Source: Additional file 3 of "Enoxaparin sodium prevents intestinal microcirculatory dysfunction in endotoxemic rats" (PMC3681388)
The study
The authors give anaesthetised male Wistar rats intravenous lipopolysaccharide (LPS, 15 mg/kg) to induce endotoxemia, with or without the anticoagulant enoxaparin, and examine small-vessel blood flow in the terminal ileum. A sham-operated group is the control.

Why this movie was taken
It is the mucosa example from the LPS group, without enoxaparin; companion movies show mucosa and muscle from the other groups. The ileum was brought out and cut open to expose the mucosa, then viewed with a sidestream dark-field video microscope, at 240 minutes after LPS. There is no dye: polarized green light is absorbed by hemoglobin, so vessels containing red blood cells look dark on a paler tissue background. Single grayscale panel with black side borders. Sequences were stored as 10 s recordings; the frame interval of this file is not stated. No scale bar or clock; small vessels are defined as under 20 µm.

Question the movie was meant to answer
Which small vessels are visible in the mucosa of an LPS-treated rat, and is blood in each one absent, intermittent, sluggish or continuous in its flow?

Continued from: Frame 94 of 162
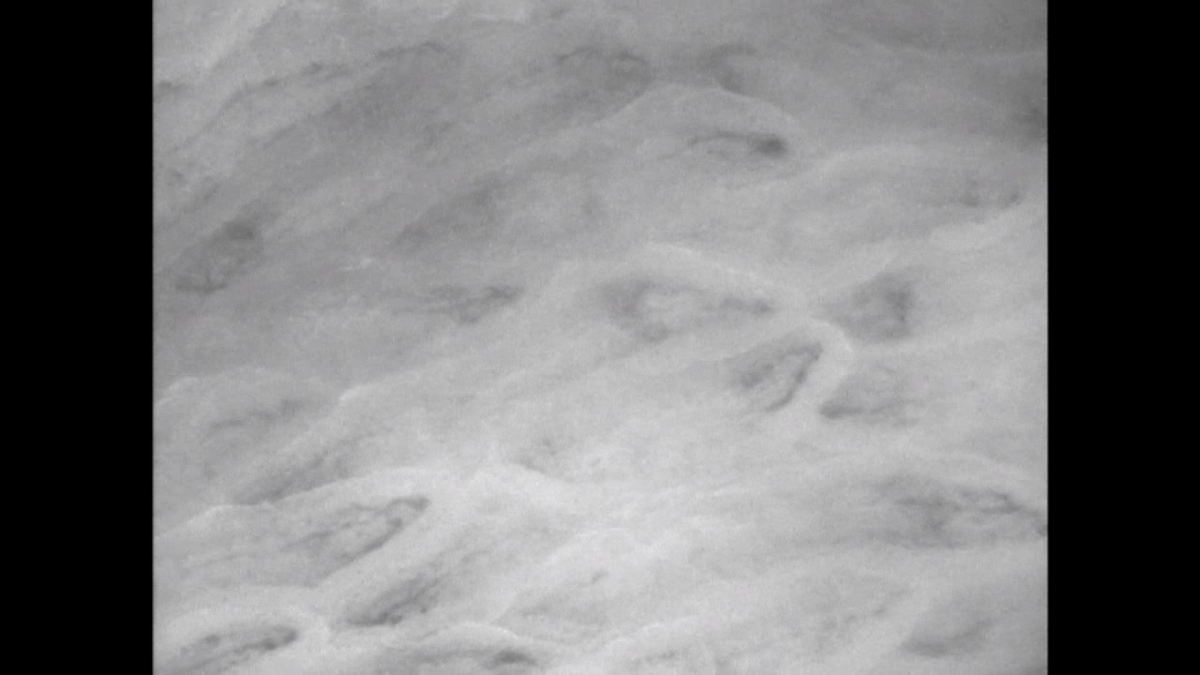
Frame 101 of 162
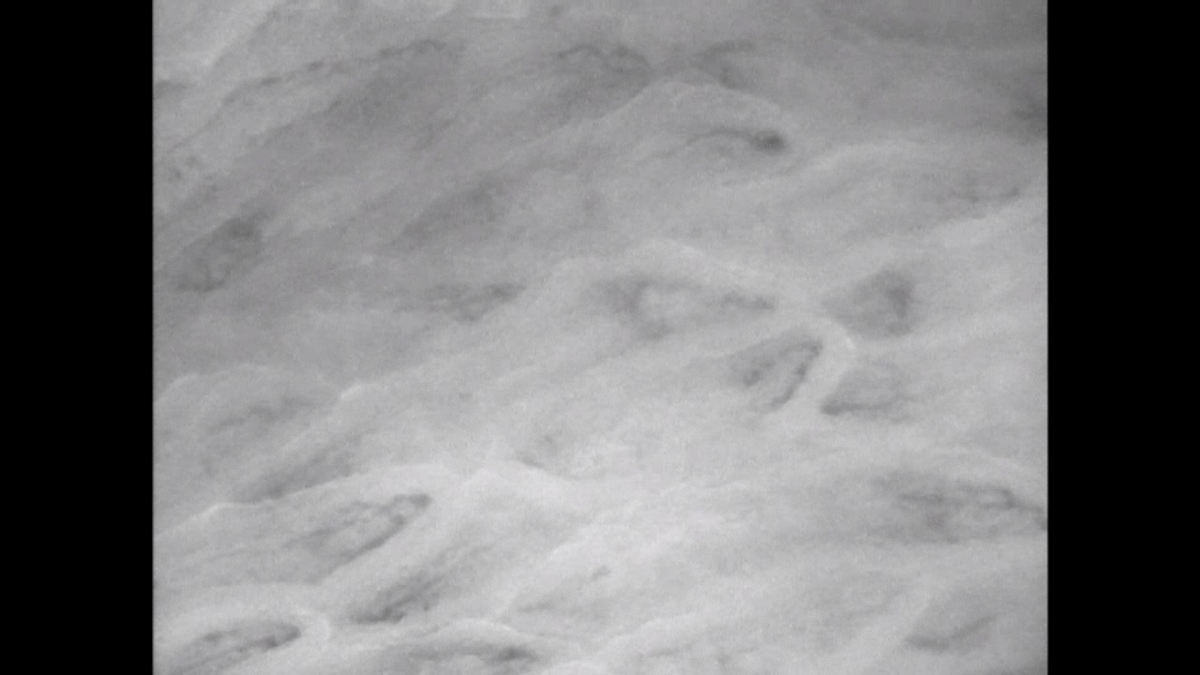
The red cells stay in the same villus capillaries, and no vessel clearly fills, empties or changes course. In the villus above the cluster, blood still drifts along the arc toward the dark spot. In the lower-left core of the cluster, the limb along the margin keeps its slightly beaded outline, and over so few frames no bead can be followed. The lower-right core's vessel and the forks of the branched villus at the right edge also persist, and the leaf-shaped villus at lower left shows both limbs joined at its tip. The gut wall is meanwhile in its displaced phase, so small differences in sharpness do not report blood movement.

The wall also carries a faint tremor that repeats about every four frames. That is probably the arterial pulse, which would make this interval less than two heartbeats. No vessel fills with each beat, but capillary flow is normally damped, and a pulse could alter speed without altering how dark a packed vessel looks. The pale stretches still show no lasting vessels.

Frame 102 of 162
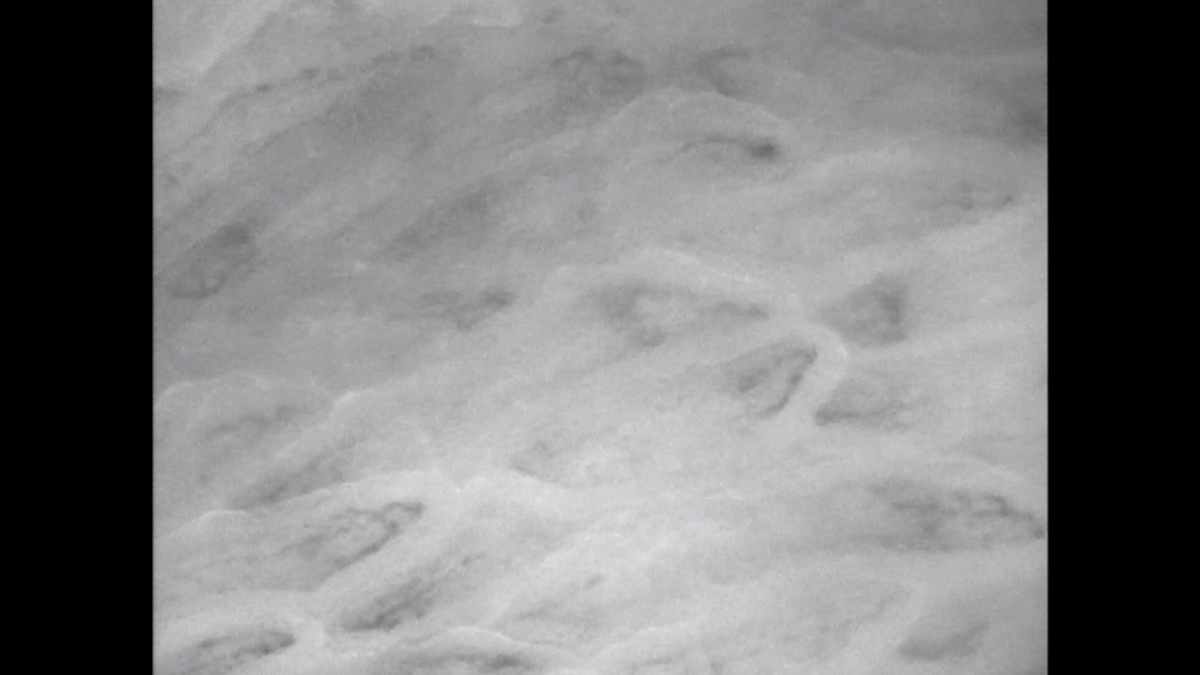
The gut wall jerks back again in this single step, carrying the villi and their red-cell-filled capillaries together. The cluster, the villus with the dark spot, the leaf-shaped villus and the branched villus all move the same way, with epithelial rims and vessels keeping their relative positions.

Returns like this came at frames 18, 46 and 74, each 28 frames apart, and each followed an outward step eight frames earlier. A quick excursion, a short hold, a fast return and a long pause fit breathing better than ileal muscle, whose contractions tend to vary. The cycle is far too slow for a heartbeat: about seven of the four-frame tremors fit into each one.

Within the lower-left core, the marginal limb's lower end looks more continuous, and the branched villus's small loop is slightly crisper. One step is too short to trace red cells at the slow pace seen in these vessels, and moving tissue changes focus. The pale stretches still gain no clear vessels.

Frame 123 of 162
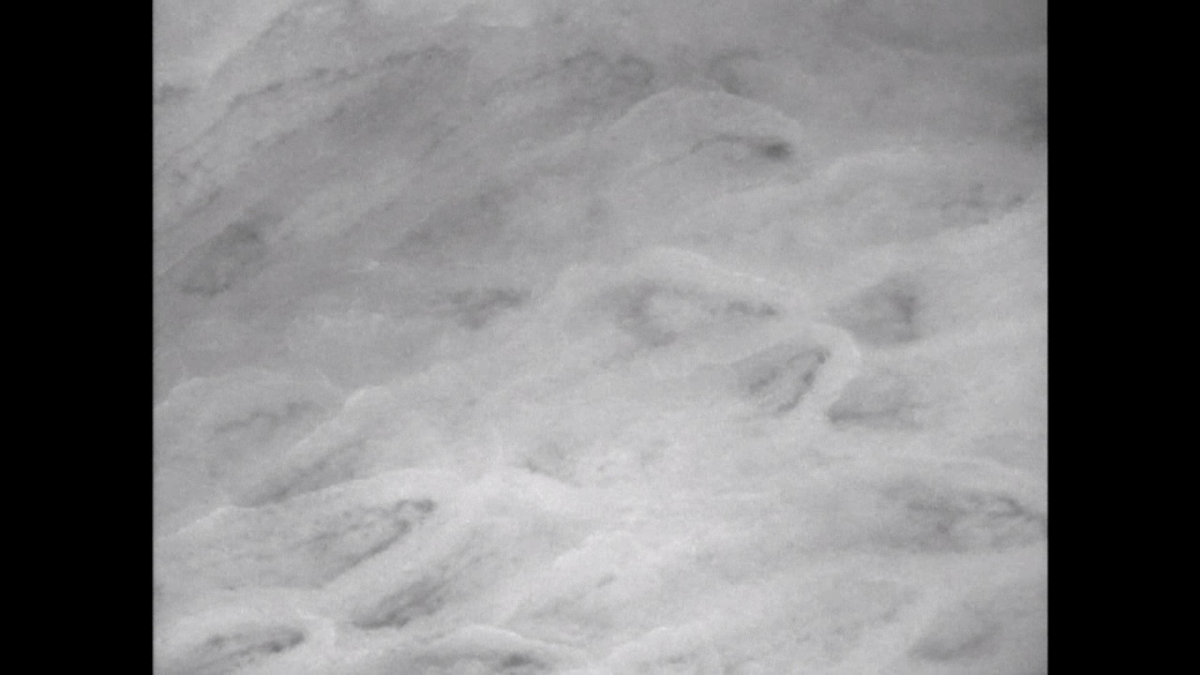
Red cells move slowly through several villi during the long quiet phase of the wall's cycle. In the lower-right core of the cluster, a pale plasma gap drifts from about frame 114 along the vessel toward its dark tip, crossing nearly half of it in ten frames; this gap is why the vessel pales. In the leaf-shaped villus at lower left, blood moves toward the tip in the basal part of the upper limb and toward the base in the lower limb. In the villus above the cluster, the thin vessel leading into the dark spot can be traced further back, and its grain moves toward the spot.

In the lower-left core, the marginal limb's tip and middle stay dark while its lower end changes from a smooth line to a more beaded one. Unevenly packed red cells in slow flow would look like this, though no single bead can be followed here.

The gut wall creeps slowly one way after its jerk and then steps outward at frame 122, 28 frames after the previous outward step. No main loop empties, and the pale stretches still gain no lasting vessels.

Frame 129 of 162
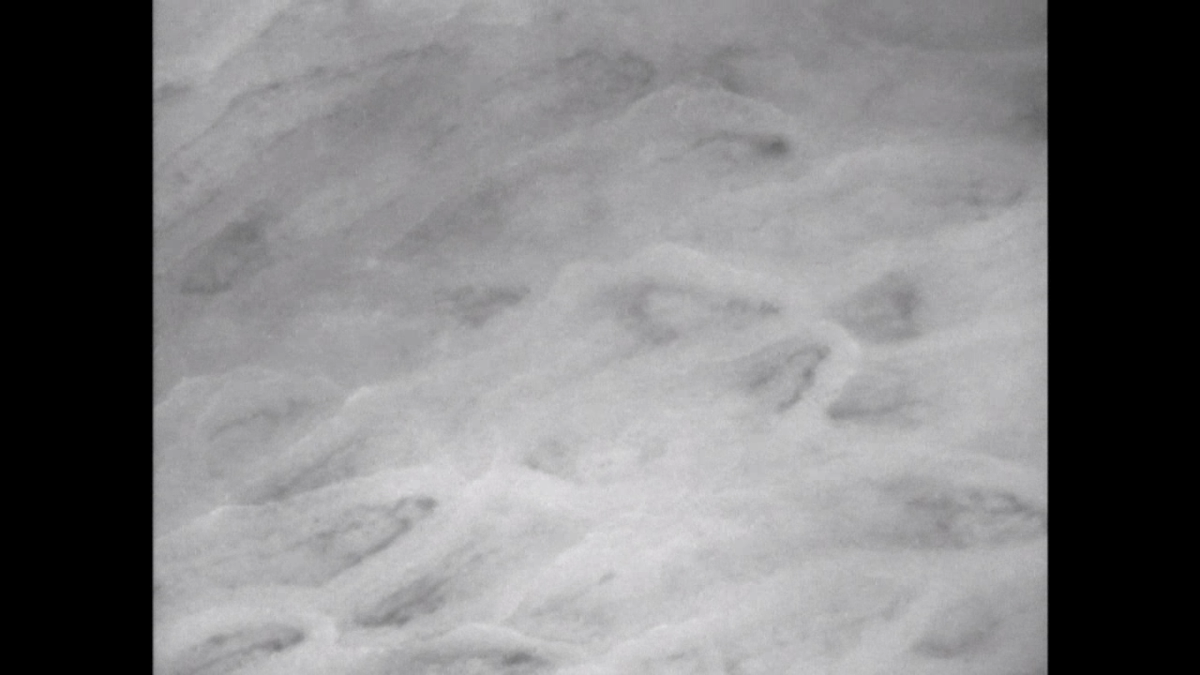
The villus capillaries stay packed with red cells, and the texture inside a few of them varies. In the lower-left core of the cluster, the darkest part of the marginal limb shifts between its tip, middle and lower end, and by the end of the interval the limb is a thin, wavy, beaded line. Slow flow with plasma gaps could produce this, but the dark segments do not advance in sequence over these few frames, so no direction can be read now. Along the arc in the villus above, blood still drifts toward the dark spot.

The thin vessel traced back from the dark spot fades again while the spot itself stays dark. The whole wall is displaced at this point of its cycle, and fine detail blurs at the last frame as it starts back, so focus or slight tilting of the villus explains the fading better than drainage. The lower-right core and the branched villus keep their vessels.

The interval is too brief to judge whether flow in the cluster has changed, and the pale stretches gain no lasting vessels.

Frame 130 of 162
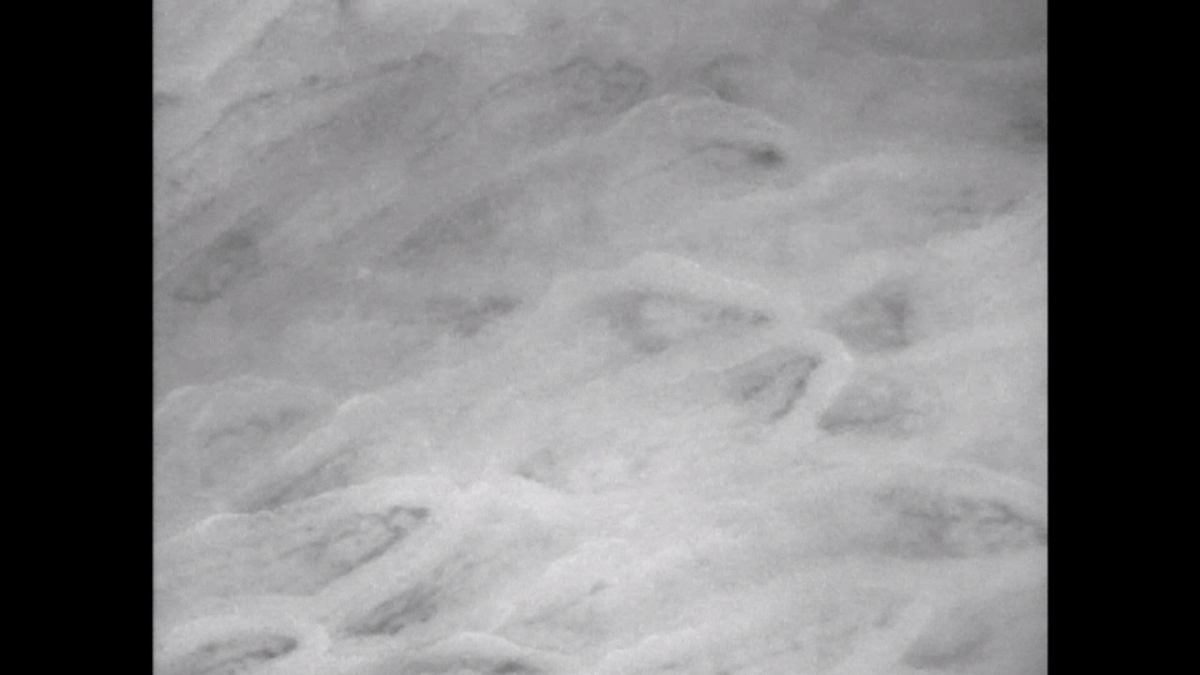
The gut wall jerks back again in this single step, and the villi carry their red-cell-filled capillaries with them. The cluster, the villus with the dark spot, the leaf-shaped villus and the branched villus move the same way by similar amounts, rims and vessels together.

This fifth return comes 28 frames after the last, as the others did. Such exact spacing fits breathing, spontaneous or ventilated, better than gut contractions, which tend to vary. If the file spans 10 s, the rate is about 35 per minute, but the four-frame tremor would then be a pulse of only about 250 per minute. Endotoxemic rats in a similar model run near 390 (PMC1750974), which would put breathing at about 55 per minute and the file at about 6 to 7 s.

In the lower-left core, the loop's upper limb softens while the marginal limb stays dark, and the branched villus's small loop blurs slightly. Both could be tissue shifting in focus. Slow cells barely advance in one step, and the pale stretches still gain no clear vessels.

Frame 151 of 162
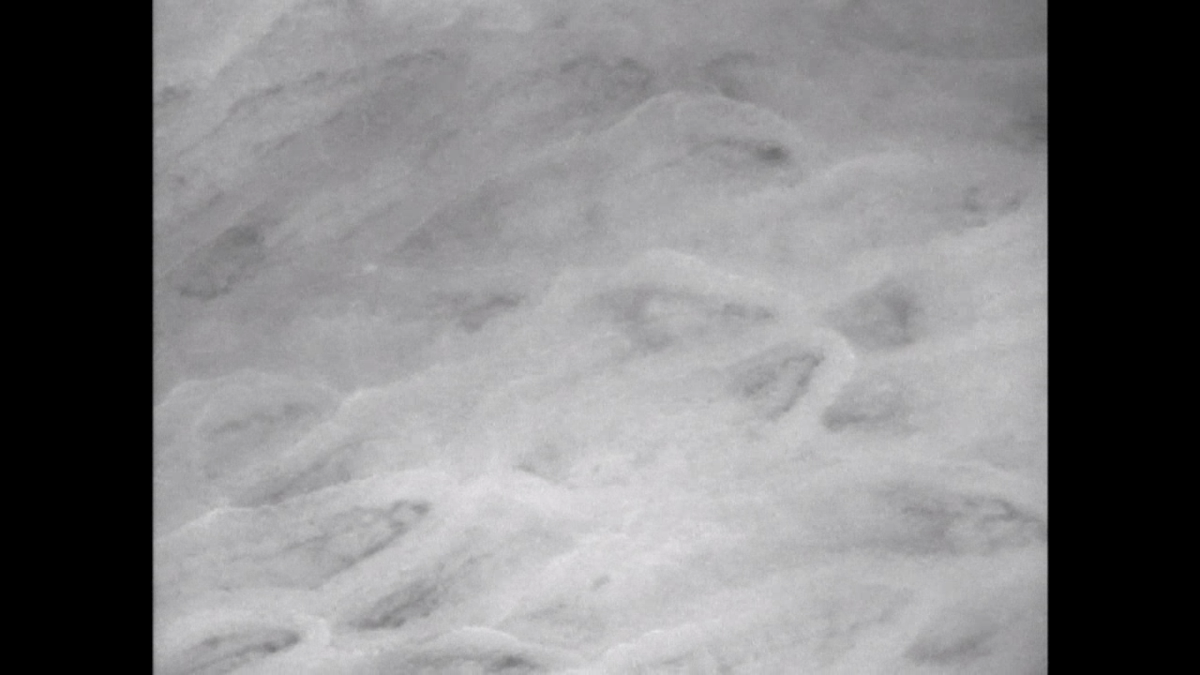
A plasma gap travels along the marginal limb in the lower-left core of the cluster. It enters the lower end at about frame 132 and moves toward the tip over the next eight or so frames, covering about a quarter of the limb before it fades near the stationary mid-limb bead. The limb's modest paling fits such gaps passing. In the leaf-shaped villus at lower left, dark clumps and then pale gaps run along the basal part of the upper limb toward the tip, faster than in the cluster, while the tip segment carries cells slowly back. The lower-right core's vessel and the arc behind the dark spot drift tipward too. Red cells are therefore moving in all of these villi, slowly and without a halt.

The loop's upper limb in the lower-left core, which had softened at the jerk, is outlined again, and the branched villus's small loop sharpens. No moving gap accounts for either, so focus may.

The gut wall rests almost still until about frame 150 and then starts outward again. The main loops have never emptied, and the pale stretches gain no lasting vessels.

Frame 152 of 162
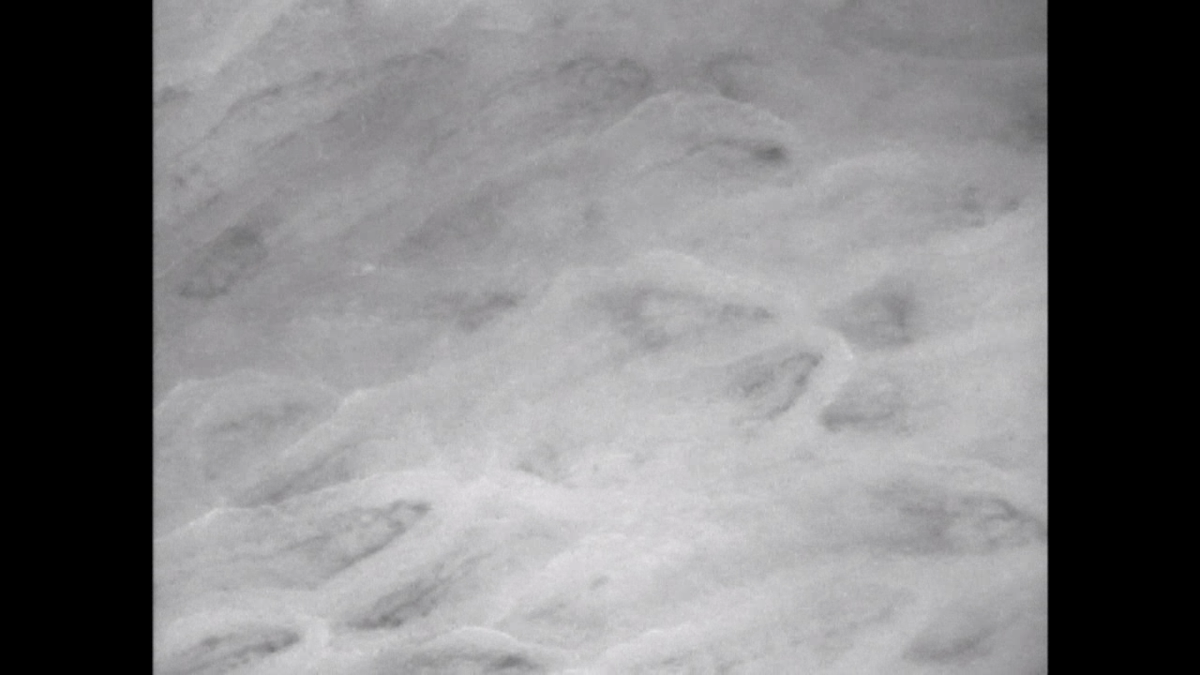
Red cells stay in the same villus capillaries, but the packing within several of them looks different after this single step. In the leaf-shaped villus at lower left, the pale gap inside the tip loop is largely closed. In the lower-left core of the cluster, the marginal limb breaks into a darker tip, a bead midway and a thin lower end. The bead sits where a dark spot has stood throughout, so it is not a clump arriving.

The gut wall is part-way through its outward excursion, which began about frame 150, although it moves little in this one step. The arc to the dark spot lengthens as the epithelial rim above it sharpens, so a small change of depth probably contributes to all these differences.

The slow flow already followed in these vessels would carry cells only a small fraction of a limb in one frame. It could shift a clump's edge but not rebuild a whole pattern, so focus probably accounts for most of this change.

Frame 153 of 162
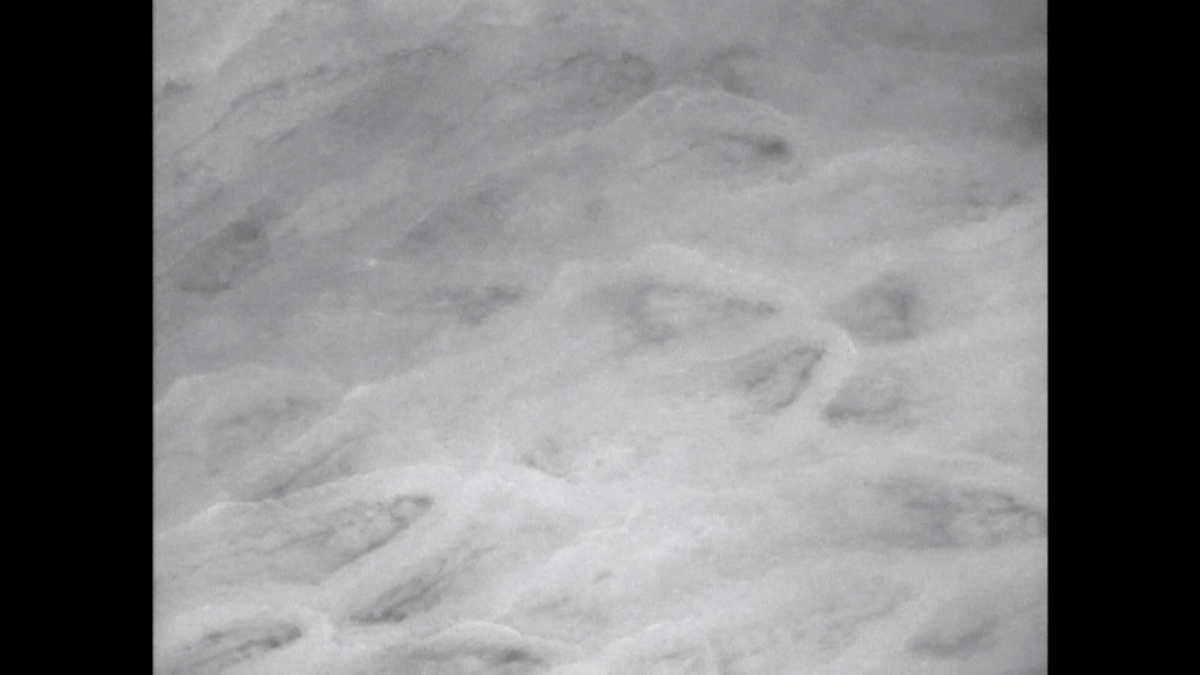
The gut wall completes its outward excursion in this single step, carrying the villi and their red-cell-filled capillaries together. The cluster, the villus with the dark spot and the leaf-shaped villus at lower left all move the same way, rims included. The direction is that of the outward steps at frames 10, 38, 66, 94 and 122, not of the returns, and the movement began at about frame 150, on the 28-frame schedule. It is therefore the first half of the next cycle, spread over a few frames, and not an irregular extra contraction.

In the lower-left core, the marginal limb that had just broken into beads reads as a more continuous line, while the lower-right core's vessel is better outlined. The arc behind the dark spot shortens again. Such quick, opposite changes in a moving wall fit shifting depth better than red cells closing gaps.

One step cannot show the slow advance of red cells along these limbs, and the pale stretches gain no clear vessels.

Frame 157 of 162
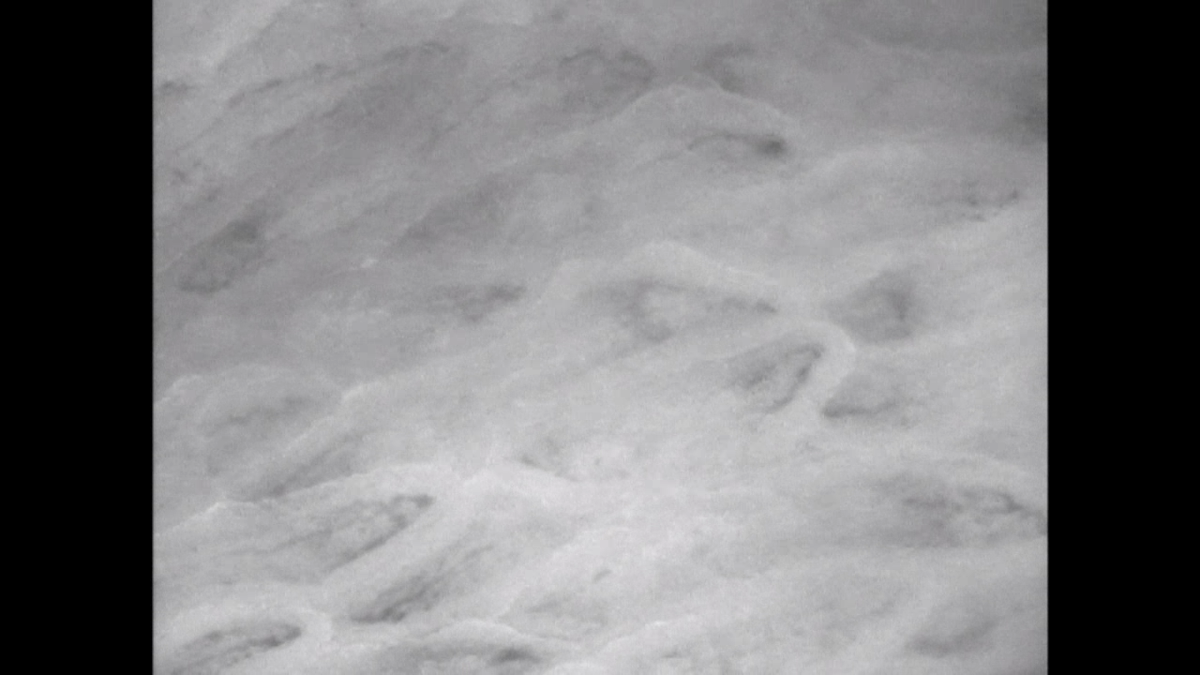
The villus capillaries stay filled with red cells while the gut wall holds its displaced position, drifting only slightly, with no clear jerk.

In the villus above the cluster, the vessel behind the dark spot becomes traceable further back over successive frames and ends as a thin, curved line. Red cells entering a plasma-filled stretch could do this, but the epithelial edge over that villus sharpens too, and the forks of the branched villus at the right edge become crisper. Returning focus probably explains most of it, as with the earlier lengthenings and shortenings.

In the lower-left core, both limbs of the loop persist. The marginal limb is darkest near its middle by the end, with a fainter lower end, at the place where a bead has stood all along. These four frames are about one beat of the faint wall tremor, too short to follow cells at the slow pace already seen here, so they neither confirm nor contradict continued flow. The pale stretches gain no lasting vessels.

